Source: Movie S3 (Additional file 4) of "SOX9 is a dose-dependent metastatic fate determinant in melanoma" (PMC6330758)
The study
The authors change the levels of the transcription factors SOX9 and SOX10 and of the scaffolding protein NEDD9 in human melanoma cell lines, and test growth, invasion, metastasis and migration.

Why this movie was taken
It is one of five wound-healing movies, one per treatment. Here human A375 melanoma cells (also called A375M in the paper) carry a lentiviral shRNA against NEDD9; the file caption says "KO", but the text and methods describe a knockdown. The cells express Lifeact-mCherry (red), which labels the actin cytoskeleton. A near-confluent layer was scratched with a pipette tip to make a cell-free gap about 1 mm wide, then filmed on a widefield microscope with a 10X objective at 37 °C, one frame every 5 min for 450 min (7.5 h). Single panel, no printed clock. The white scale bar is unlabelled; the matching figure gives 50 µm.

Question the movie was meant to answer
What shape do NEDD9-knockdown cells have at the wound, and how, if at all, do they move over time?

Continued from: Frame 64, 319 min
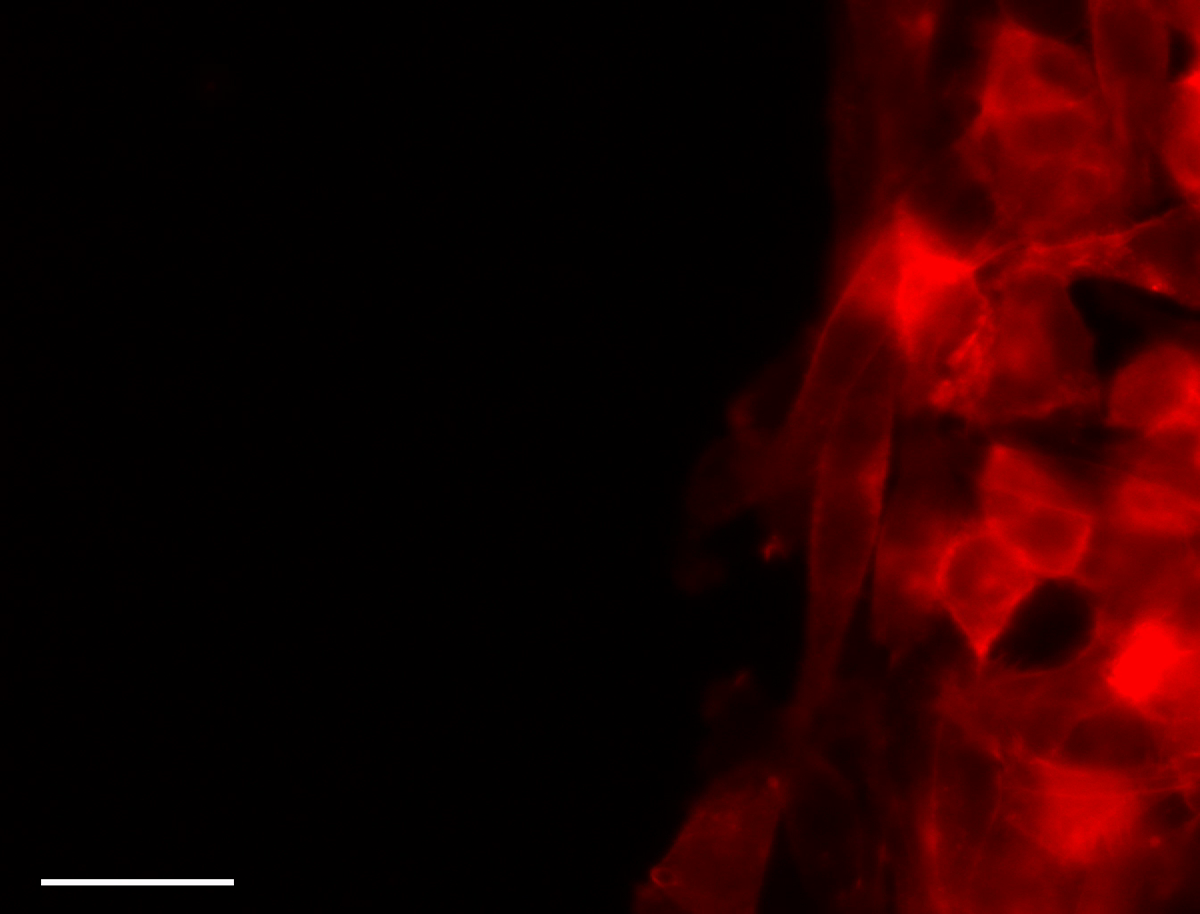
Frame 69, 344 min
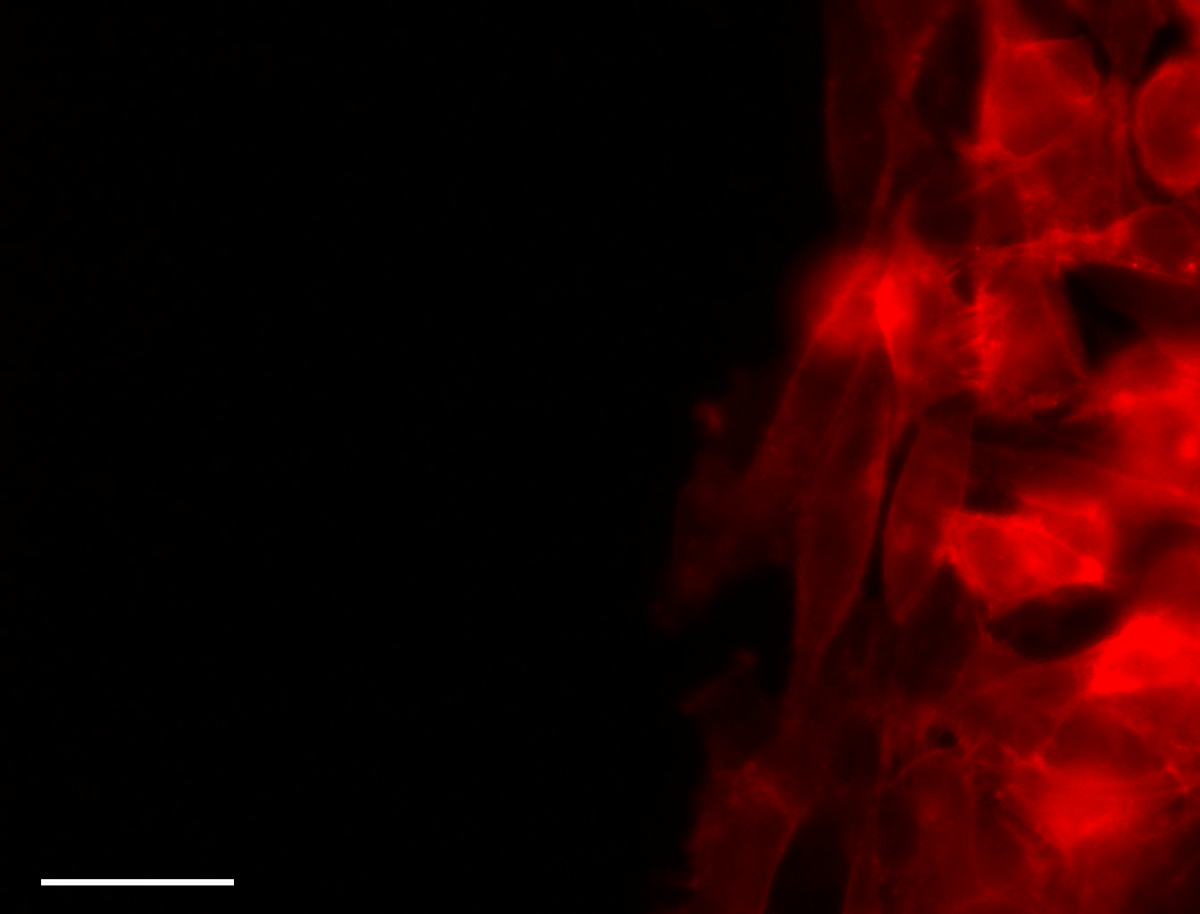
The two rounded NEDD9-knockdown cells behind the front reverse their contraction together. Between 324 and 329 min they lose their separate Lifeact rims and flatten into one angular, actin-rich pair with a straight upper border, which suggests that adhesions re-form at the corners and spread tension across both. Fusion is possible but unlikely; overlap would also hide their boundary. The dim cell beside them takes on a spindle shape along the margin as a slit opens beside the former central leader.

The bright cell changes position more than area: a blurred bulge appears on its gap side, probably a thick part riding over the dim cell, while a hole opens behind it. From about 329–334 min, short actin spikes span its contact with the dimmer neighbour like teeth, as expected of a junction under pull.

The front still gains little. The central lamella edges out about 6 µm at its tip, and the dim lobe beside the lower leader pushes about 7 µm into the bay with a knobbed edge. The lower leader itself keeps its tip until 334 min, then withdraws it by roughly 9 µm and broadens, so its earlier advance is partly lost.

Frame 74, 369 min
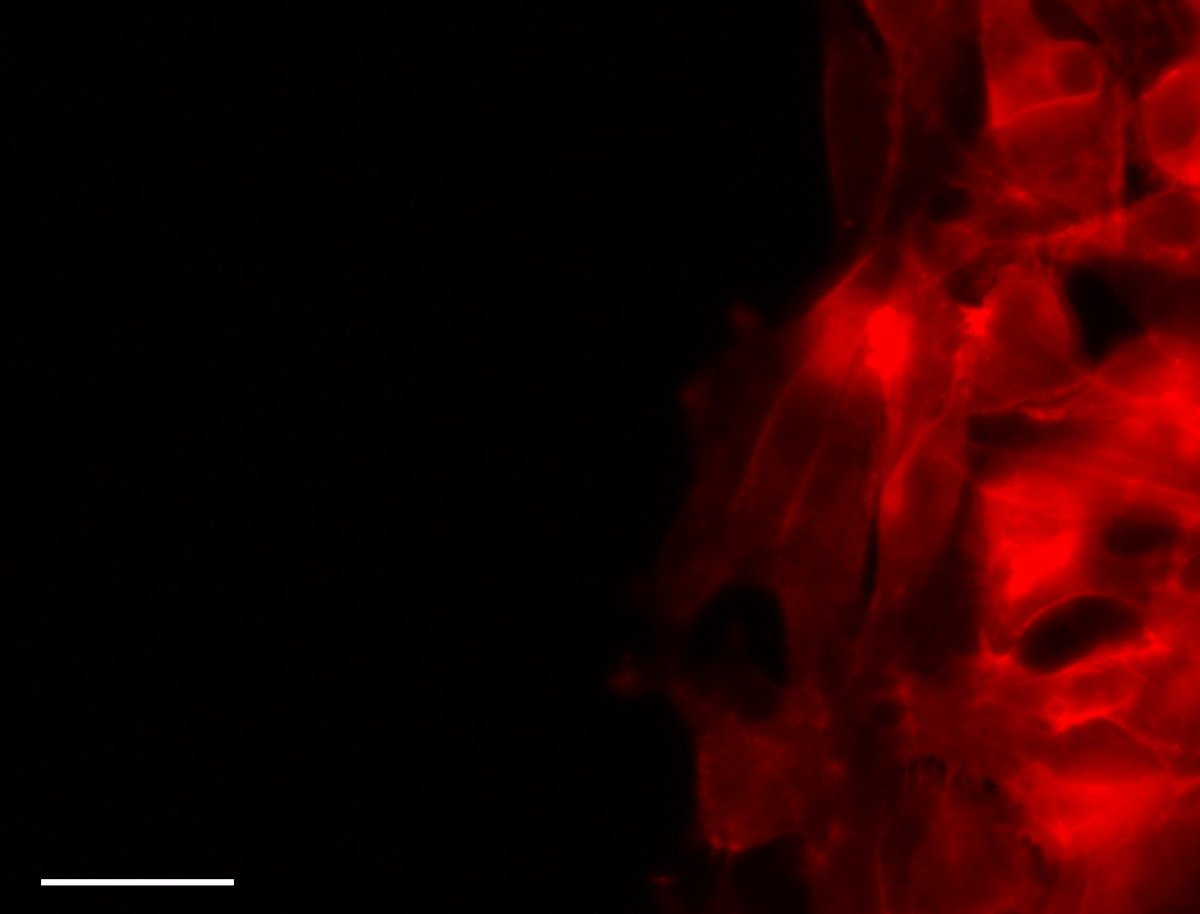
The NEDD9-knockdown front now advances mainly by joining up. The central lamella broadens toward the upper margin, gaining only a few micrometres outward, while thin processes from it and from the lower leader's side meet at about 359–364 min, turning their bay into an enclosed hole. A knobbed, actin-tipped process then protrudes nearly 20 µm beyond the earlier front there, mostly after 359 min. It grows from the dim lobe along the leader's upper edge, which has less than half the body's signal. This could be the leader's own thin front or the low-expressing cell beside it; widefield overlap hides the boundary. The leader's other side gives way: its lower edge withdraws by roughly 15 µm, leaving Lifeact-rich corners and a fine fibre, as expected when adhesions resist retraction. Protrusion at this part of the margin has changed direction, with little body travel into the wound.

Behind, the angular pair tightens at 349 min, then flattens and spreads about 15 µm along the neighbouring oval hole, so its earlier respreading was not final. The toothed junction condenses into a dense line, then a bright patch by 369 min as the adjoining hole enlarges. Tension is probably concentrating on a shrinking contact. The bright cell's thick part meanwhile shifts about 10 µm along the margin, not into the wound.

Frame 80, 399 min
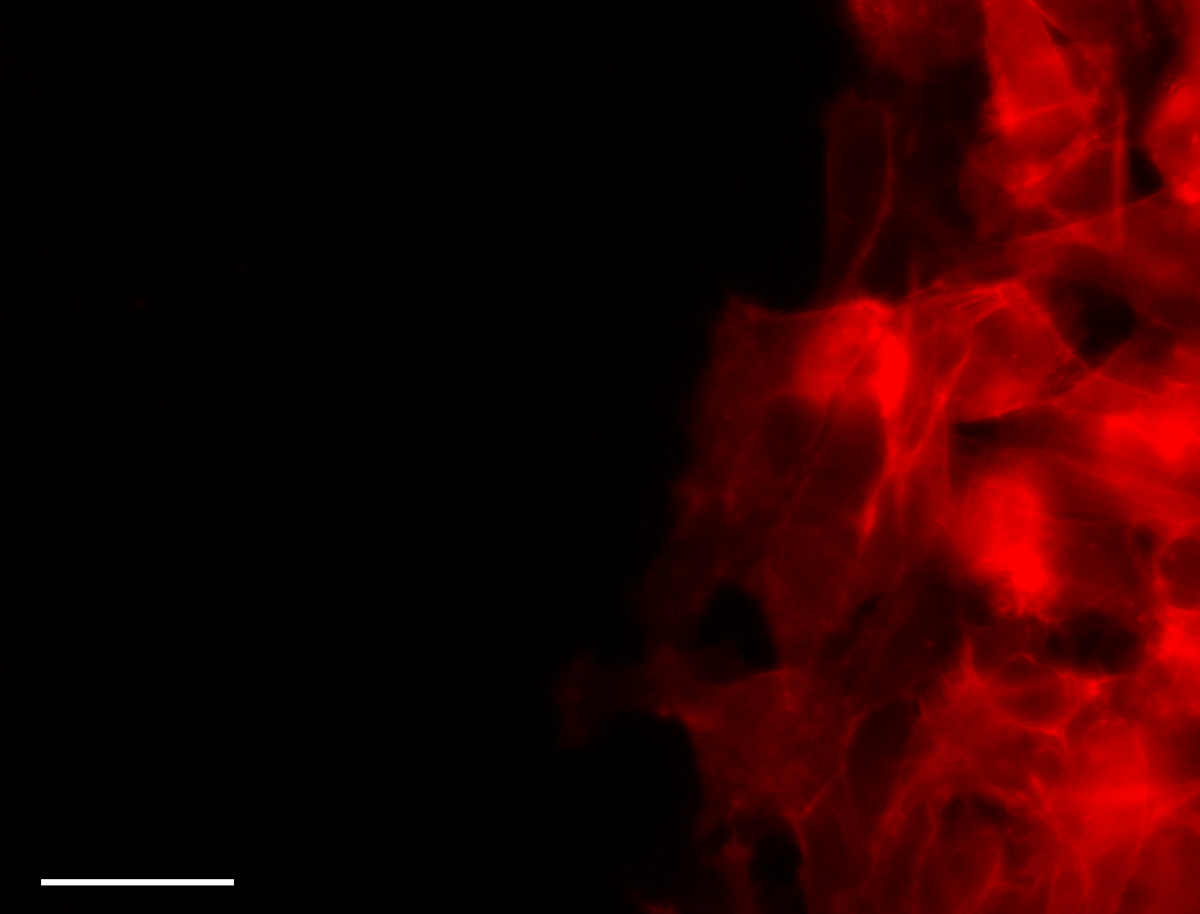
The NEDD9-knockdown cells keep protruding at one point while releasing contacts elsewhere. The process at the lower leader's upper edge extends another 12–15 µm into the gap, fastest between 384 and 394 min, and its actin-tipped point broadens into a thin, blunt lamella. The leader's body gains little outward, but its upper edge advances along the dim band that lines the enclosed hole, and the band narrows while the hole shrinks and becomes triangular. The central lamella squares off its upper corner with little outward advance.

At the upper margin, the dim spindle cell loses its upper hold after 379 min and that end recoils 20–25 µm by 389 min, leaving a rounded end and a tail still attached below, as expected when adhesions give way under tension. A still dimmer sheet remains behind it, reaching the cells above.

Behind, the angular pair lets go of its lower corner around 374–379 min and tightens into a compact, blurred mass about 22 µm wide; thin strands then cross the oval hole. The dense junction patch does not break: it draws out into parallel Lifeact bundles along a straight border, so its load is probably now shared. The slit beside the former central leader also closes.

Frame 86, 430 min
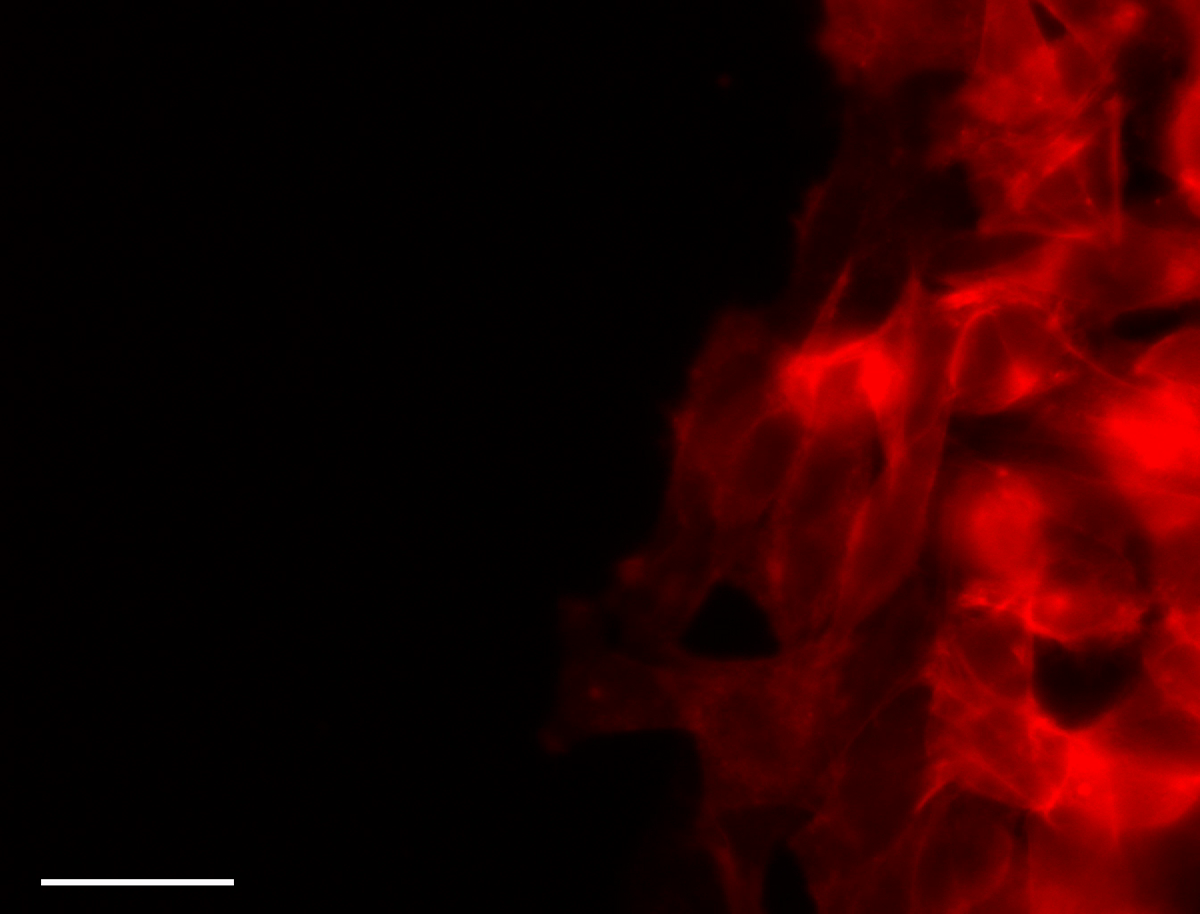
The NEDD9-knockdown cells now put protrusion mostly into widening and rejoining. The process beside the lower leader gains only about 4–5 µm, but from about 415–420 min a thin lobe spreads beside it toward the central lamella, broadening this protruding region to nearly 40 µm. The dim band lining the enclosed hole disappears by about 415 min and the triangular hole stays open, so it is not steadily filling.

At the upper margin, the dim spindle cell's rounded end loses its Lifeact rim by about 404–410 min and merges with the thin sheet behind it, which reaches the cells above. Respreading or simple overlap could give this look, so whether its recoil reversed is unclear. Its lower edge does protrude, bulging about 7–8 µm into the gap by 430 min, while the edge above it draws back slightly. The bright cell pulls its upper border back by about 10 µm and arches, leaving Lifeact-rich spikes, probably where adhesions still hold.

Behind, the compact pair separates in shape: a blurred round body remains while its lower part spreads from about 415 min with an actin-rich edge, arguing further against fusion. The oval hole below loses its strands and enlarges to nearly 30 µm, while the one beside the parallel bundles narrows to a slit.

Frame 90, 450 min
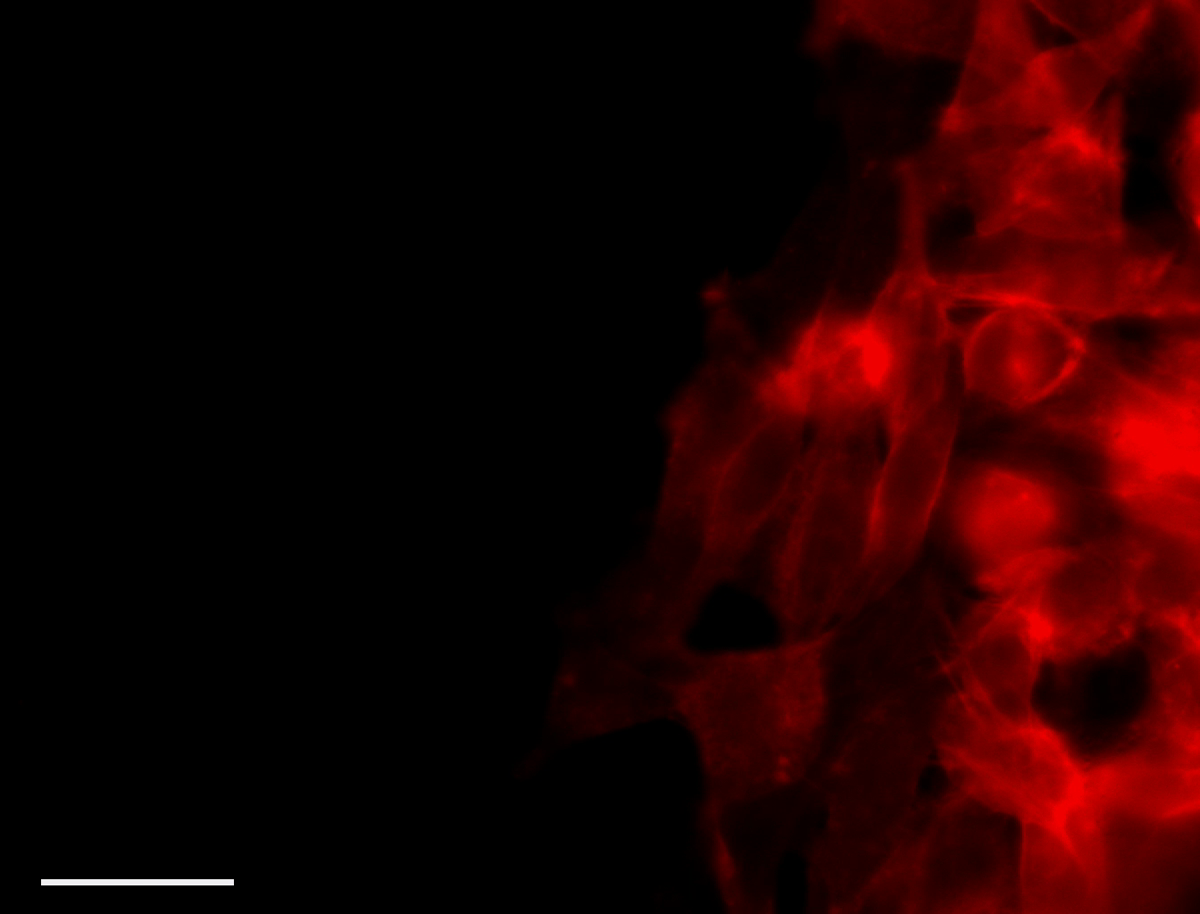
At the end, the NEDD9-knockdown cells still polarise, but their fastest growth runs along the margin. The spindle-shaped cell behind the bright one sends an actin-rich process about 25–30 µm toward the upper cells, mostly from 435 to 450 min, well over 1 µm/min, while its lower body gains sharp cortical edges. In front of it, the upper margin's bulge keeps its ground through 445 min; it looks cut back only in the last frame, whose darker background hides thin edges.

The process beside the lower leader narrows to a faint point only about 7–8 µm farther out. The leader's body keeps its place and pulls taut from about 440–445 min, with a straight upper border and pointed rear corner, consistent with contraction against adhesions. Behind, the cell below the parallel bundles rounds within a Lifeact rim. Contractile rounding or mitotic entry could explain this.

Over 7.5 h these cells switched between rounded, spread and elongated shapes, and many protrusions retracted or turned aside. Movement still accumulates: the margin ends roughly 45–70 µm ahead of its start. Poorly sustained polarity fits reduced NEDD9, but that link remains a guess.

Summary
These NEDD9-knockdown A375 cells move by coupling actin-driven protrusion, adhesion and actomyosin contraction, and their coordination changes repeatedly. Ruffled lamellae spread from the margin in the first 111 min, giving nearly half of the final advance. A lower leader then stretches out an actin-rich tip by 167 min, and a central leader polarises by 197 min. Its rear recoils at 197–212 min without forward travel, and both leaders have lost their pointed fronts by 288 min.

Behind them, cells round within Lifeact rims and respread, while contacts tear (167, 313–319 min) and re-form. After 359 min, processes bridge the lower bay and a new protrusion extends into the gap, either from the lower leader's thin front or from a dim cell beside it.

Comparing first and last frames, the front advances roughly 45–70 µm, with a thin process about 100 µm out, averaging 0.1–0.15 µm/min. The bright cell shifts about 70 µm toward the wound, if tracked correctly. Movement is intermittent, but it accumulates. The wound stays open.

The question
The movie answers this partly. Knockdown cells show no single shape: compact, rounded cells (0, 288, 450 min) coexist with thin, spread cells, a wedge-shaped leader (167 min) and spindles along the margin (288 min), and individual cells switch between these. They do move. The front advances most before 111 min, then mainly at its lower edge to 167 min and at its central and lower parts later (253–450 min), as a loose, perforated sheet with no cell migrating away alone. Protrusions often retract or turn sideways.

In the scrambled-shRNA movie, cells are mostly elongated or angular, with fine projections along their edges and wider spaces between them, and the clearly round cells at the front divide into two. In the SOX10-knockdown movie, many bright cells stay round. The NEDD9-knockdown cells lie between these. Cell-covered area per length of margin grows by about 65 µm here and 80–90 µm in the control, but that margin starts far more irregular. With one field each and no knockdown level, I cannot say whether NEDD9 loss slows movement or favours rounding; thick, overlapping cells also make some outlines uncertain.

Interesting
1. Rounding is often reversible and no clear division follows it (0–111, 182–238, 313–344 min), whereas rounded cells in the control movie visibly split. It could reflect bouts of Rho–ROCK contractility when Rac signalling is weak; in A375M2 melanoma cells NEDD9–DOCK3–Rac1 opposes the rounded, Rho-driven state (PMC2941746). I am fairly sure of the shape cycling, but not of its cause. A DNA marker would exclude mitosis; RhoA/Rac1 biosensors, ROCK inhibition and NEDD9 rescue would test the mechanism.

2. Leaders protrude without reliably moving their bodies: the central rear releases without forward travel (197–212 min), and its tip later collapses by about 9 µm within about 5 min (273–278 min). Front adhesions may be short-lived: fibroblasts lacking NEDD9 disassemble focal adhesions faster and adhere less strongly, yet move faster in 2D, and the effect on 2D speed varies with cell type (PMC3324407). Confidence is moderate for the behaviour and low for the cause, from only two leaders. Paxillin imaging with traction-force microscopy, in control and rescued cells, could test this.

3. A toothed cell contact condenses into a dense patch, then parallel Lifeact bundles (329–399 min), whereas another contact snaps (313–319 min). Some junctions may reinforce under tension. Confidence is low to moderate because overlap could mimic a junction. Confocal imaging of cadherin and vinculin, with laser cutting, would test it.

